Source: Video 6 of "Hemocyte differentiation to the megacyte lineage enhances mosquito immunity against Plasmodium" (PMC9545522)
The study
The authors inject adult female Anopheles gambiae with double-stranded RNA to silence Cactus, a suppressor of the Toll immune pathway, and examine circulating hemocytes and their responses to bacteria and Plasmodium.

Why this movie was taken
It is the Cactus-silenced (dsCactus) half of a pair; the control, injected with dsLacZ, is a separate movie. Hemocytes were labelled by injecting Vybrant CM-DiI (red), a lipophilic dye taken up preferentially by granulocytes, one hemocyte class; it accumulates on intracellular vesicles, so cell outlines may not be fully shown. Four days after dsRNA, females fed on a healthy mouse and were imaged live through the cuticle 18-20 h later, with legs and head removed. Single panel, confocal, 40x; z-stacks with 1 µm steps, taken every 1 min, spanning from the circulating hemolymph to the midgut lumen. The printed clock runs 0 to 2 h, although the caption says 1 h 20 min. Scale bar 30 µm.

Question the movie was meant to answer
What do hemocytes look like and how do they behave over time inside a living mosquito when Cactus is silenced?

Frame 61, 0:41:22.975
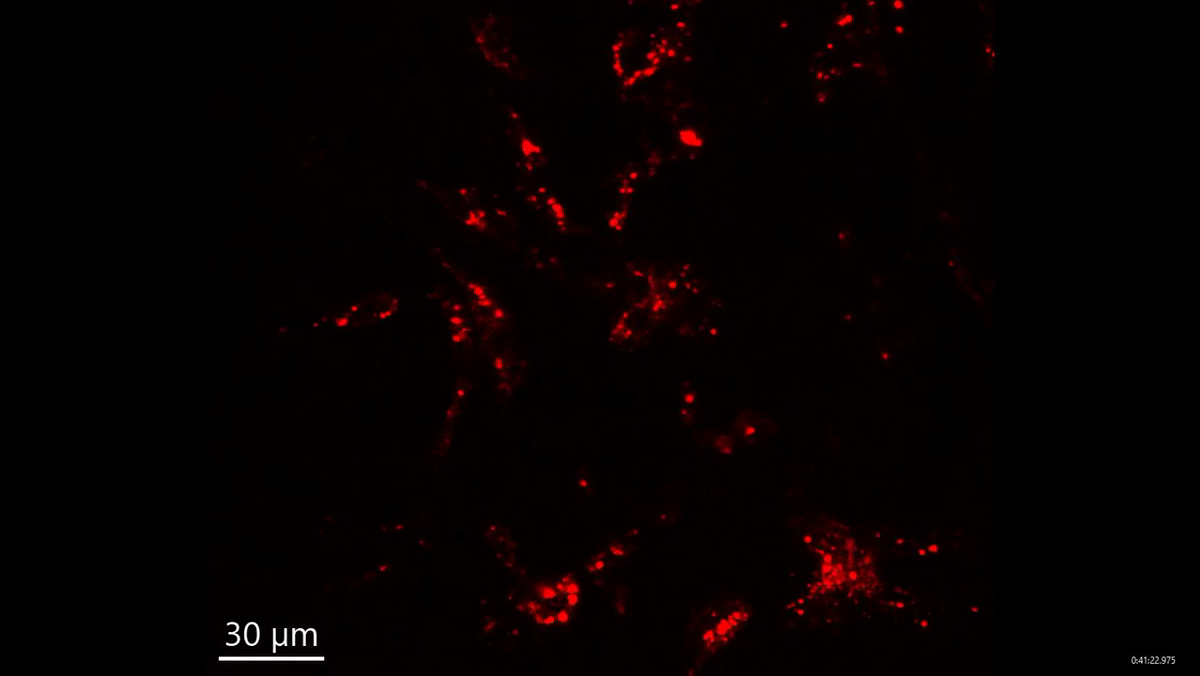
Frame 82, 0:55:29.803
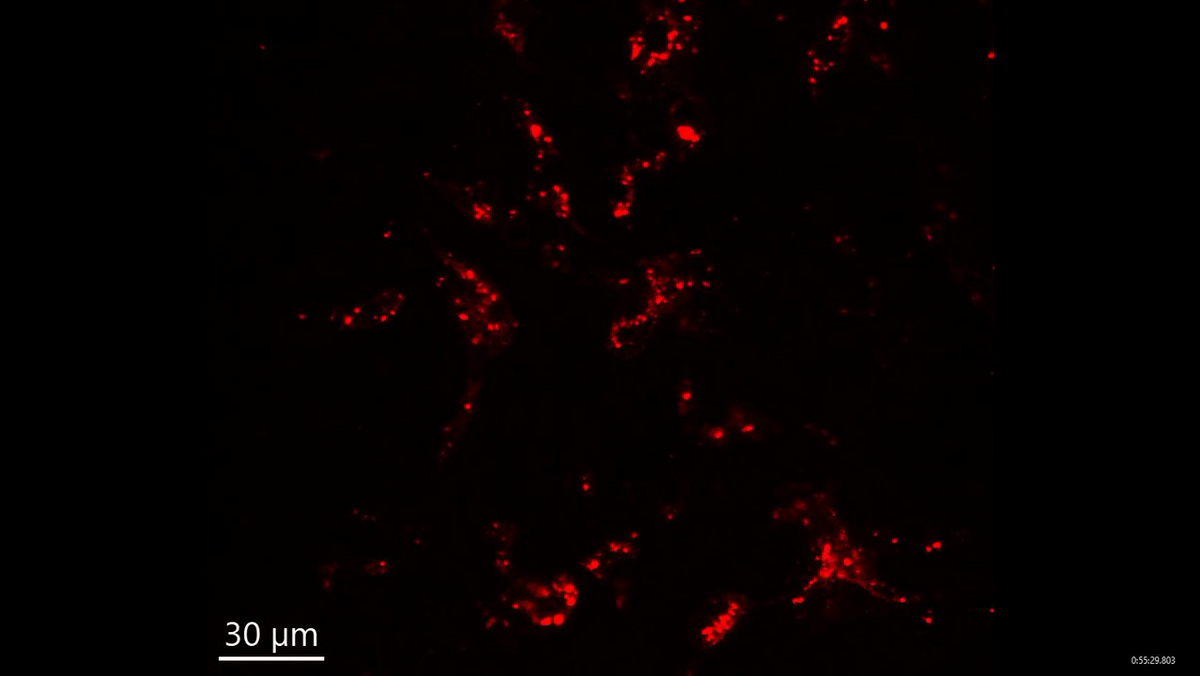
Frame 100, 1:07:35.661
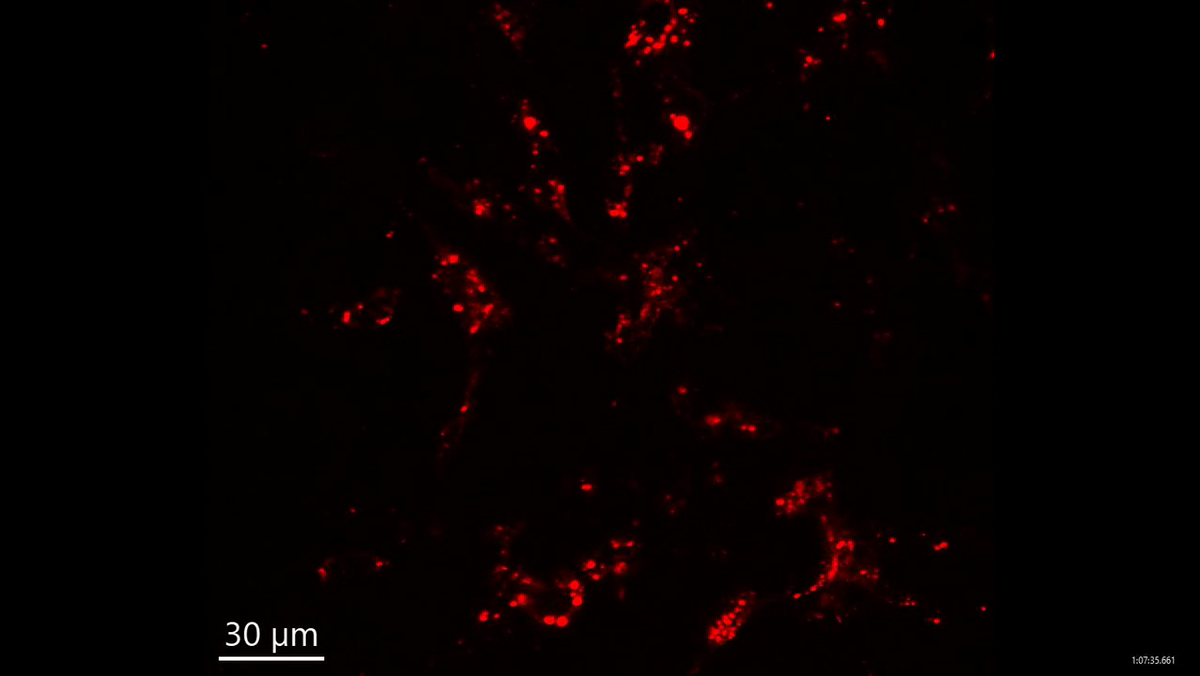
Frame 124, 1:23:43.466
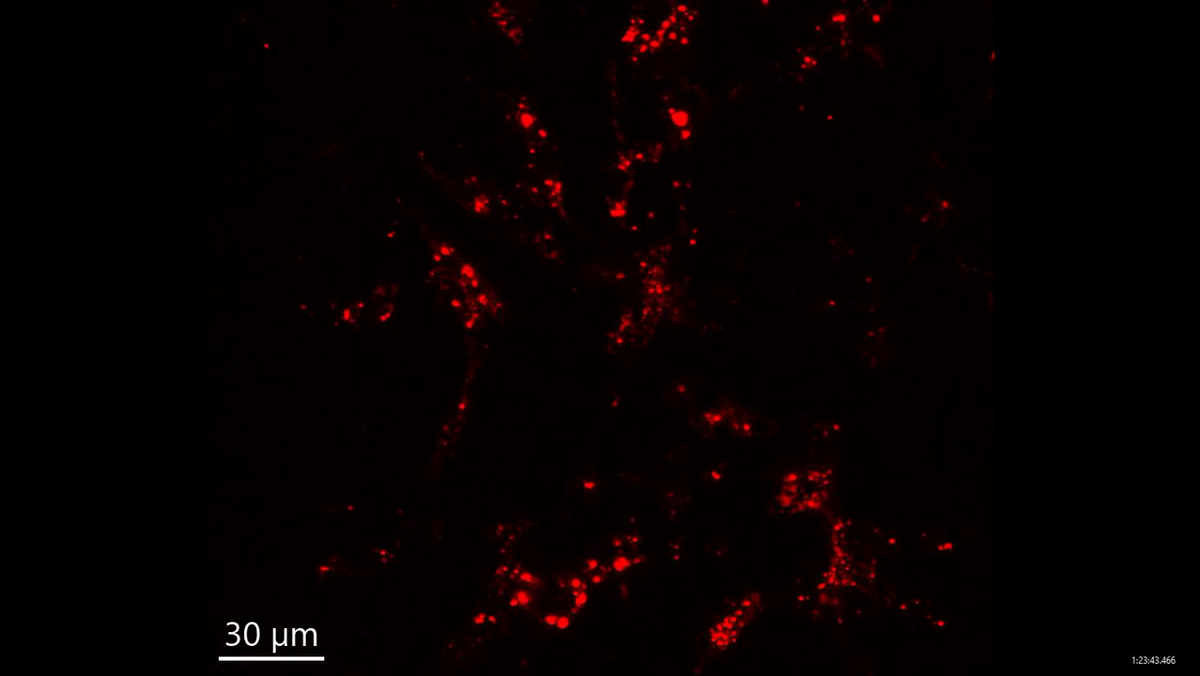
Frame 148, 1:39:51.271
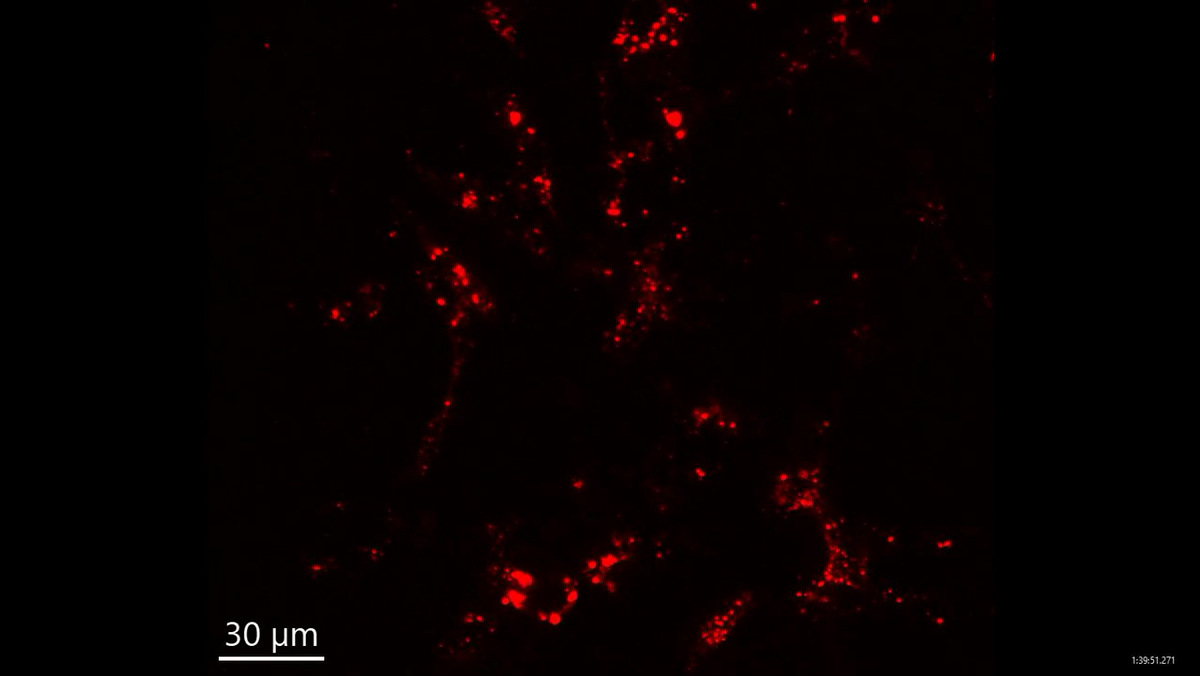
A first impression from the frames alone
A compact giant granulocyte becomes two vesicle-rich bodies about 20 µm apart joined by a beaded bridge. Seen: one compact vesicle mass up to about 0:41. A dim lobe is outlined by about 0:45-0:55, fills with bright vesicles by 1:05, and shows a ring around a clear center by about 1:12-1:15. It remains linked to a thinned core by beads to 2:00. Inference: this could be one cell spreading a broad arm and moving its vesicles into it, a second granulocyte emerging from under or over the first, or a slow separation resembling fission. Blood feeding is known to change hemocyte numbers and states, so the last is not absurd, but no mitotic figure can be seen. Stationary puncta return over 0:43-0:47 and more come into view around 1:00-1:08, so changing depth explains part of the appearance. It does not easily explain the later opening of the ring or the changing bridge.

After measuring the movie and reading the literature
A giant mosquito blood-cell mass becomes two-lobed
In one living mosquito, one very large dye-filled blood-cell mass put out a dim arm that filled with bright vesicles within about 25 minutes and stayed linked to the original body; the movie cannot tell one stretching cell from two overlapping cells moving apart, and gives little support to cell division.

What would decide the question cannot be tested here: there is no membrane label, no nuclear label and no raw z-stack. The report concerns one mass, in one field of one mosquito.

The large vesicle-packed mass at lower right does become two vesicle-rich bodies joined by a thin link. It measures about 28 by 31 µm at 20 min by eye, in the paper's megacyte size class (>25 µm). A dim arm leaves its upper edge at about 36-44 min. Bright vesicles appear from about 53 min and lobe signal levels off near 77-81 min. The bodies settle 29-30 µm apart and do not separate further after about 69 min. The link is above background in 20 of 20 frames tested from 61 min.

Parts of the first report fail. The mass lost a third of its signal between 8 and 41 min, before any lobe existed. The lobe's clear centre is no larger than chance gaps between spots in 9 of 9 frames, although the test found a plain ring in another cell in only 1 of 3 frames.

One cell or two stays open. For one cell: dim continuity before filling, a level summed signal during filling, and one vesicle followed 11.7 µm from the edge of the mass into the lobe in about 17 min. Against: the outer lobe brightened before the inner part, no bright stream crossed the neck, and the core was already dimming. A dimmer dome lay on the core beforehand, with the tracked vesicle at its edge, so a second cell sliding out could have carried it. A dim blob and haze also lay at the lobe site. I give one cell about 45% and two cells about 43%.

The rest of the field brightened by 15% in the same period, so depth change contributes. A second bead-linked complex in the field gained a companion without loss from its main body; it is not a repeat and weakens the use of such links as evidence for one cell.

Fission is about 3%: no rounding, severing or continuing separation, and the paper finds 0.3-0.7% phospho-H3-positive granulocytes. The dsLacZ movie, one field, shows smaller cells and no such event in sampled frames, which cannot test a Cactus effect.

The source paper already says that these cells stretch their cytoplasm and touch each other in this movie. Only the measured course of one event is added.

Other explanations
(a) Two overlapping cells, one sliding out while staying in contact: about 43%. FOR: at 24-40 min a dimmer rounded dome, about 16 µm by eye, sits on the brighter core with the tracked vesicle at its edge, so that vesicle's path does not separate one cell from two; outer part brightens first; separate dim blob before filling; faint haze at the lobe site from about frame 10 (7-9 against about 5 in the nearest control box; another control box at the bottom read 7-8 early); the paper reports that dsCactus cells touch and cluster. AGAINST: no bright separate cell beforehand; separation stalls. (b) Focus or depth change alone: about 6%. FOR: rest of field rises 1384 to 1589 over 54-79 min. AGAINST: the lateral vesicle path and the reshaping. It probably contributes to brightness. (c) Division or fission: about 3%. FOR: two vesicle-rich bodies with a link. AGAINST: no rounding or severing, no further separation after about 69 min; phospho-H3-positive granulocytes 0.3-0.7%. Nuclei are unlabelled, so it is not excluded. (d) Other, such as an arm following a tissue strand: about 3%, not testable.

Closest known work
Nearest, PMC9545522 (opened): same movie; already reports cytoplasmic stretching and contact of dsCactus cells. What is left as new is only the timing and measurements of this one event. PMC3660217 (opened): Anopheles gambiae granulocytes divide in circulation, sometimes asymmetrically; mitotic index 0.05% in naive mosquitoes, 0.63% nine hours after E. coli. Same: possible two-body granulocyte. Differs: fixed cells with tubulin and DNA label showing real mitotic figures. PMC3188524 (opened): blood feeding raises Aedes hemocyte abundance and BrdU labelling; no live splitting in the passages read. PMC7471008 (search result only): live imaging of ookinete midgut invasion. PMC9348853 and PMC10768004 (search results only): insect hemocyte plasticity; multinucleate giant hemocytes in drosophilids. Seven searches showed no report of a mosquito hemocyte splitting without mitosis; this cannot prove absence.

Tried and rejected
First crop missed part of the cell; replaced. Signal conservation as proof of transfer: rejected, because core decline precedes the lobe. Second bead-linked complex as a repeat: rejected; its companion rises from 3 to 93 while the main body goes 217 to 230 (24-120 min), as another cell or depth change would give. Clear centre as nucleus or vacuole: not above chance spacing, with a weak test. Vesicle track before frame 31: rejected, the tracker jumps inside the saturated core. Kymograph for vesicles crossing the neck: none seen as a bright stream.

